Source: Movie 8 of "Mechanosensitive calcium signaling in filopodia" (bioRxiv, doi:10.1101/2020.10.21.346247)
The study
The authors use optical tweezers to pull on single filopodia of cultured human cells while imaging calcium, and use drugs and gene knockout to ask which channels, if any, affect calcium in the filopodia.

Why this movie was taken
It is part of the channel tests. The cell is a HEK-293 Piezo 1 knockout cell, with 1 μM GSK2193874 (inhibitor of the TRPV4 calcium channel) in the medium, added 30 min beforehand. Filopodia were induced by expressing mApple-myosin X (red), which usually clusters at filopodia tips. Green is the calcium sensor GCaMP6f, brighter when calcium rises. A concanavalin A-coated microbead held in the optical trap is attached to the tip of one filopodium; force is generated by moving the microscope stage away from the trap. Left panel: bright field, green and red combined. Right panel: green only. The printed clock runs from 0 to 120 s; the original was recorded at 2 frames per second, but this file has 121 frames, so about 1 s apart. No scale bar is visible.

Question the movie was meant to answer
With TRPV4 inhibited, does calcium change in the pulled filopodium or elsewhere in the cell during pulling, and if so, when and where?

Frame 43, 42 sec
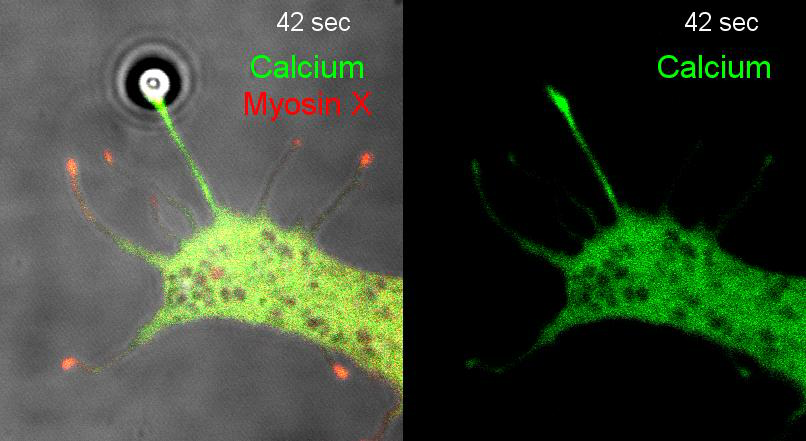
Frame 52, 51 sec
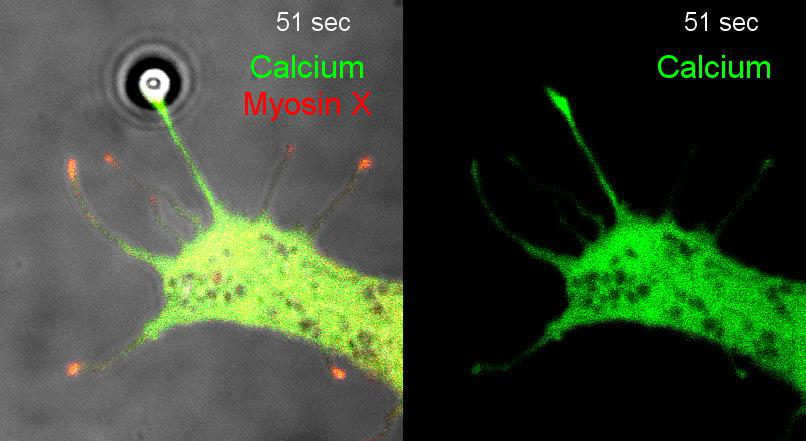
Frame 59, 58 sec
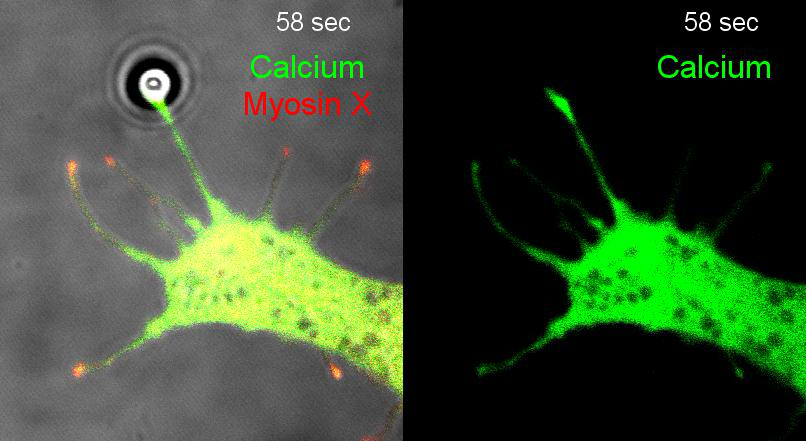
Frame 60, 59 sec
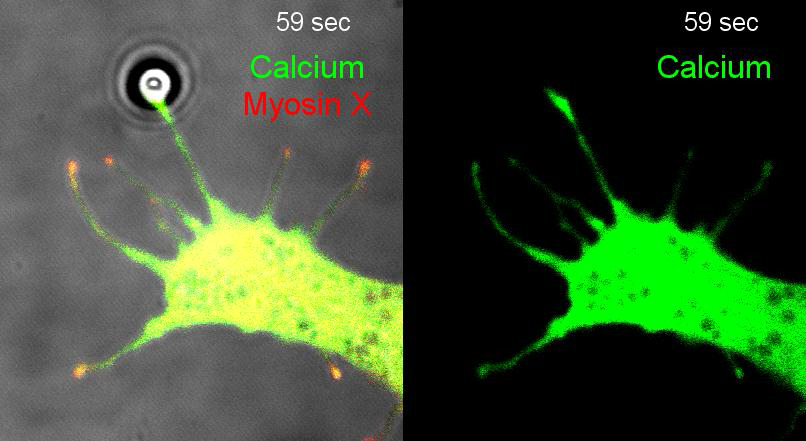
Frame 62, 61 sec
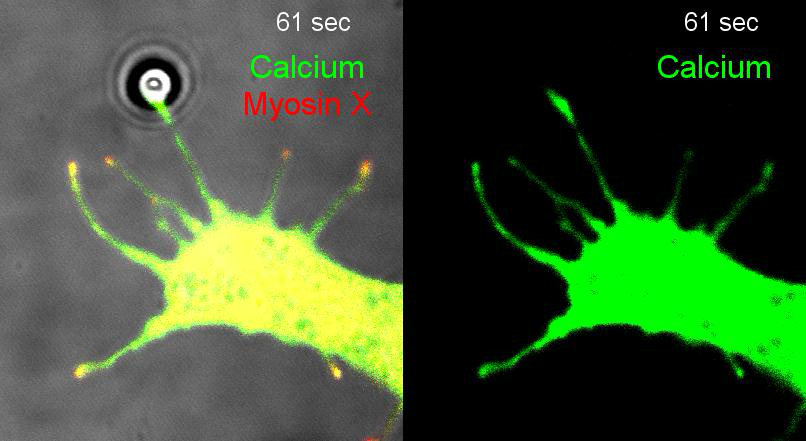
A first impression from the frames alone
Staircase of calcium steps at the pulled base ends in a body-wide wave. Seen: a small transient at 44-45 s, steps near 51, 54 and 58 s, then saturation across the body by 61 s, all strongest near the pulled base and with no jump in bead position. Known: IP3 receptors are opened by calcium and can give regenerative release. Inference: a minute volume under load may prime or trigger the whole cell through store release. Spontaneous activity that happens to start here is not excluded.

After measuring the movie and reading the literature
Pulling one filopodium precedes a whole-cell calcium wave
In one cell, calcium in the body climbed unevenly and then surged across all of the visible cell while one thin protrusion was being pulled; the authors already report this activation, and only one of the five small steps before it was clearly centred on the pulled protrusion.

The event is one wave in one cell, and the tests for its cause are missing: this movie has no store block, no IP3-receptor block, no calcium-free medium and no second pull site. None could be run here.

The cell is a Piezo1-knockout HEK-293 cell with TRPV4 inhibited. Calcium rises first at the tip of the pulled filopodium, then in its shaft, then in the body. The front body starts a slow climb at about 38 s, and regions more than 200 px away reach the same fold-rise at 48 s. At 58-60 s the body surges to display saturation, with the far side last. Bright field and myosin X tips are steady at 51 s, while the same check detects an imaging drop at 98 s.

The first reader's 'staircase at the pulled base' holds only in part. Of five rises, one (49-50 s) is centred on the pulled base: distance correlation -0.73 against -0.37 to 0.23 in quiet windows, with an origin 14-40 px away. The rises at 43-45 and 53-55 s are small and not localised. The rises at 51-52 and 58 s fit best to cytoplasm about 100 px inside; the first clearly beats noise, the second by one of two measures. By 57 s, 41 % of base pixels are clipped, so the ignition point cannot be settled.

The bead does not jump, the distal shaft is dimming as the body rises, and no distal or mid-shaft pulse precedes a step. Simple spill from the shaft therefore cannot supply the surge and an amplifier is inferred. Store release fits known HEK-293 behaviour, and force-driven store release is known in stem cells, but membrane channels and spontaneous activity remain open. The thapsigargin cell shows no body saturation, yet its heat map has late signal at the base and body; the calcium-free cell shows neither signal.

The staircase was seen in 0 of 5 other movies, sampled too coarsely for a fair test. Movie 5A has one burst around the base.

The source already reports the main result. Its Movie 8 legend describes global cell activation, and its text gives 4 of 11 pulled cells against 1 of 11 unpulled and proposes a global trigger. Fig. 5 plots only shaft maxima for this drug, normalised as in Fig. S3. What is left is a kinetic detail in one cell. Unclipped imaging while pulling at different sites, with and without store block, would test it.

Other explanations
(a) Spontaneous transient coinciding with the pull: about 0.3. For: 4 of 5 rises not base-centred, early rise shared by the front half, source unpulled rate 1 of 11. Against: base-centred rise at 49-50 s, tip-shaft-body order. 
(b) Amplification by plasma-membrane channels, such as L-type or stretched cortex: about 0.35 as the amplifier. For: L-type dependence of filopodial signals in the source; the thapsigargin heat map still shows late signal at the base and body (Fig. 3C). Against: apparent interior focus and a 1-2 s front (inference). 
(c) Diffusion from the filopodium as the whole signal: under 0.05; shaft dims while the body at least doubles. 
(d) Focus, light, thickness or display change: under 0.05 for 51 and 58-60 s; clipping and moving vesicles do blur the origin. 
(e) Laser heating or damage by the trap: not testable here.

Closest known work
Nearest: the source preprint (opened), same movie, same global activation and trigger idea. Left as new: only the time course and step origins in this one cell. 
PMC4337650 (passages): tweezer traction at 300 pN on stem cells gives oscillations from stores in calcium-free medium; differs in cell, bead site and force. 
PMC5960674 (passages): trap indentation raises calcium locally in a neurite, then in other neurites; cites early entry followed by larger waves likely from stores; small signals, no staircase. 
PMC7253181 (passages): IP3-evoked global signals in HEK-293 have puffs on the rising phase; no force. 
PMC11011116, PMC4300085, PMC5146291 (openings only): all-or-nothing release in HEK lines; abortive and propagating waves in a model; L-type channels at filopodia. A journal version of the source was not found in PMC.

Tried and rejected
Origin from threshold times of small low-percentile blocks: uninformative, moving vesicles give false early blocks. Base-centring of the 43-45, 51-52, 53-55 and 58 s rises: failed against matched quiet windows. Interior origin at 58 s: passes with the median, fails with the upper quartile; the unclipped-only fit is biased. Light or focus jump at 51 s: rejected, with 98 s as a positive case. Bead jump: none. Shaft pulse before steps: none in distal or mid shaft. Automatic scan of the other movies: confounded by shape and focus, used only with frame views. Movie 5B, which would time the 5A burst, was not opened (five-movie limit).

